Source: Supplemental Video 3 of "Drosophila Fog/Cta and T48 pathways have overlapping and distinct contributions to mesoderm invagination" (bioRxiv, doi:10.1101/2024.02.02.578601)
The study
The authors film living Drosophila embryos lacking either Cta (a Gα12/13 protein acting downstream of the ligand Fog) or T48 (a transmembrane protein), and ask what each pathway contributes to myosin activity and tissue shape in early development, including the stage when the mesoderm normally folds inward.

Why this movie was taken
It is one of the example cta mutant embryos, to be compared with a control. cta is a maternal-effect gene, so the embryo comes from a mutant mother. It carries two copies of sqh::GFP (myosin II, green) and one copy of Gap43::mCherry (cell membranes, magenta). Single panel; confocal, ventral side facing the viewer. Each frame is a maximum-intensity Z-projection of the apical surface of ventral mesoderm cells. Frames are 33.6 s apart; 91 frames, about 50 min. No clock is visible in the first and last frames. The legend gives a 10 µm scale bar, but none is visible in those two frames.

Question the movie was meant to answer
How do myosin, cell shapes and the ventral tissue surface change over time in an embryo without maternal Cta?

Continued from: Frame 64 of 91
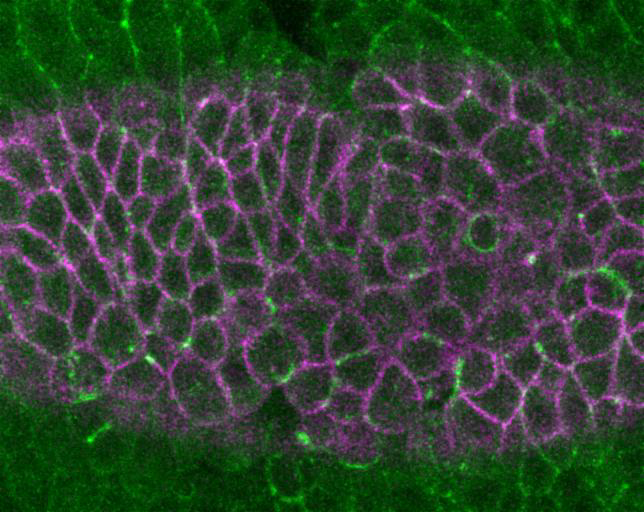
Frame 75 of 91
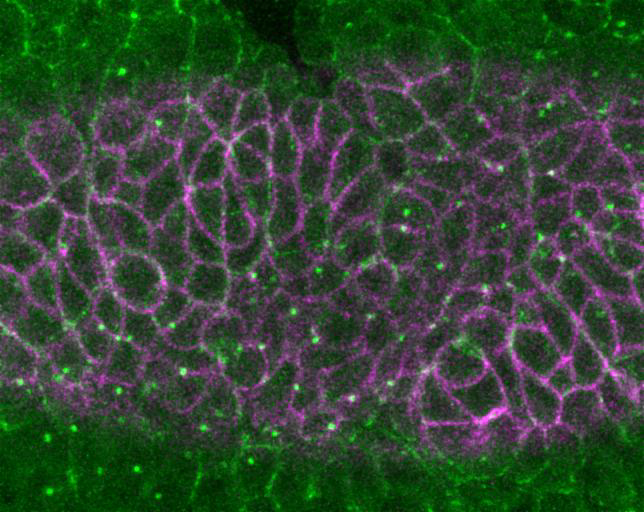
Division has swept through the band of cells left at the surface, and cytokinesis is now finishing in many of them. Near the seam, one rounded cell gathers diffuse Sqh::GFP, forms a bar across its middle about a minute later, and shortens it to a short segment by the next minute. Similar rings give way to persistent Sqh::GFP points, some overlapping Gap43::mCherry, between smaller cells; most are probably midbodies left where the rings closed. The band is now a broad field of small, weakly outlined daughters dotted with midbodies, as expected if it is uninternalized mesoderm.

The ectoderm on the far flank behaves differently. Its cells keep large, sharply outlined apices and mostly do not divide, and toward one end they advance by about two cell widths toward the midline, against the dividing band. One round cell at their front stays undivided with a late Sqh::GFP patch, perhaps approaching cytokinesis. This advance may be late closure over the remaining mesoderm, or continued convergence of the germband.

Divisions also appear beyond the notch among the oblique files, where another cell has just rounded. The narrow columns beside the notch broaden into ovals, probably as folding strain eases or cells round. The fold closes at one flank but remains open at the other. Cytokinetic contractility appears robust without maternal Cta.

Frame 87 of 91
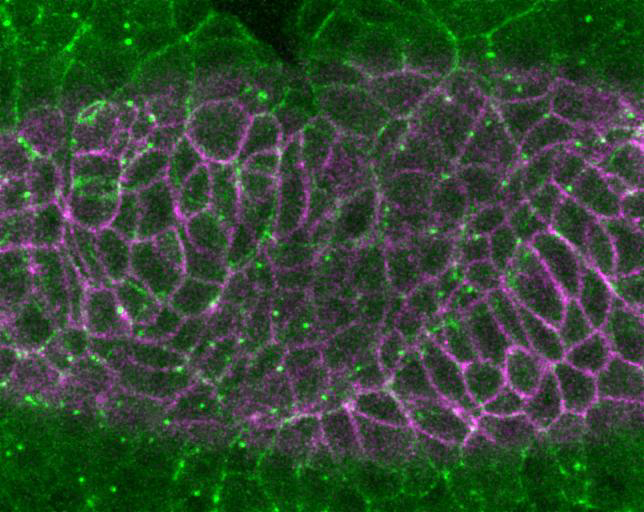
The ectoderm of both flanks is closing in on the divided band, while cell divisions are still starting beside it. Toward one end, the far-flank cells advance about two more cell widths toward the midline, and near the other end the opposite flank moves the other way, so the two converge. The far-flank front becomes a row of slanted columns carrying Sqh::GFP specks along its edge. The weakly outlined, midbody-dotted cells between the flanks remain at the surface, so closure over them is not finished.

Among the small-celled ectoderm, a round cell near one end of the sheet stays intact for over four minutes. Paired Sqh::GFP bars then mark the cleavage site, and about a minute later contract to a spot between two smaller daughters. A later-rounding neighbour now carries similar bars, and the rim of the sheet shows a small Sqh::GFP loop, probably another ring seen face-on. Mitotic entry is therefore staggered and continues to use myosin without maternal Cta.

Within the far-flank cluster I see no clear cytokinesis. Its round cell becomes smaller without a visible ring, its bright Gap43::mCherry contact breaks up, and small round cells appear beside it. Intercalation is possible, but cells rising into the captured depth could look similar. Narrow columns persist beside the still-open fold, so its strain is not released.

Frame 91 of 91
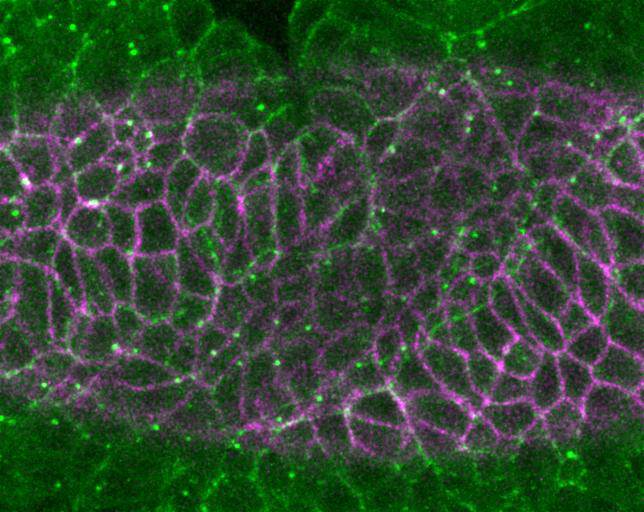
Staggered cell division continues to the end of the movie, with several myosin rings near one end of the sheet closing within about 2 min. In the later-rounding cell, the paired Sqh::GFP bars draw into a narrow loop, then a short bar between two rounded daughters, and finally a compact spot. The small loop at the rim also condenses to a point, which supports reading it as a ring seen face-on. These spots overlap Gap43::mCherry, as expected where the ingressing membranes meet at a midbody.

Neighbours reshape around the new daughters, while a large round cell near the fold stays undivided. The fold remains open at one flank, and narrow columns still border it. A broad band of small, weakly outlined, already divided cells still separates the sharply outlined ectoderm of the two flanks, so the ventral surface is not closed by ectoderm as it is in the control.

Overall, without maternal Cta this embryo assembled apical myosin, formed a furrow and brought its flanks together, but probably left part of the mesoderm at the surface, where it divided. The gaps in its myosin mesh and this remnant are both absent from the control, so they plausibly follow from lost Cta; cytokinesis itself was intact.

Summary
In the wild-type ventral mesoderm, Fog–Cta and T48 both promote Rho1 activity, and the resulting apical myosin, coupled through junctions, folds the tissue inward. In this embryo without maternal Cta, apices first fluctuated individually and grew more unequal. Faint Sqh::GFP specks appeared along one flank at about 5 min, built into patches by 8 min and strands by 9.5 min, and joined into an open mesh by 13 min, while less contractile neighbours stretched into columns. The contractile surface sank from view unevenly by about 15 min, and the flanks met from about 18–20 min, leaving a lagging pocket. T48 and other Rho1 inputs probably supplied this contraction.

From about 20 min the ectoderm converged on the midline and stretched along the axis, with myosin-rich boundaries across it, as in germband extension. Broad, unconstricted cells beside the seam stayed at the surface, rounded up and divided from about 30 min. By the end (50 min) a band of small, midbody-dotted cells, probably uninternalized mesoderm, still lay between the two ectodermal flanks, which were closing in on it.

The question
The movie answers this largely: without maternal Cta, folding was substantial but incomplete. Myosin still progressed from diffuse signal (frame 1) to patches (frame 16) and a mesh (frame 24), and a furrow closed along much of its visible length (frames 28–51). Compared with the control movie, the approach to closure took about as long, roughly 9 min from first myosin, but the mesh had gaps: nearly empty stretches remained, whereas control myosin filled the whole band. This fits the known role of Fog signalling in coordinating constriction rather than enabling it [PMC7054018]. Some cells that never constricted then divided at the surface (frames 55–75), as the mesoderm does in the severe cta embryo.

Limits remain. This is one embryo and one control. Mesoderm identity is inferred from position, timing and appearance, because no fate marker was imaged. The contractile apices left the captured depth, so fading myosin may mean internalization or disassembly.

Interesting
1. Lateral cells showed Sqh::GFP streaks across the long axis by frame 28, before clear axial stretching. Planar polarity, mesodermal pull or both could align myosin. I am confident of the alignment but not of its cause. Measuring junctional myosin by angle, in *cta* embryos with and without *snail* or Toll-receptor function, would separate them.

2. A notch opened late, near frames 47–55, and was still open at one flank at frame 91. It could be the cephalic furrow, or an ectopic fold of an extending germband whose posterior end cannot move away, as in *fog* mutants [PMC4636290]. I cannot choose between them. Even-skipped labelling and a view of the posterior midgut would decide.

3. Far-flank ectoderm advanced about four cell widths toward the midline from frame 64 to 85, against the dividing cells. It may be closing late over leftover mesoderm, perhaps helped if division softens that tissue. I am confident of the movement, less so of its meaning. Twist or Snail labelling with deeper stacks would show whether the band is mesoderm and whether it is eventually covered, and blocking these divisions with a *string* mutation would test their role.

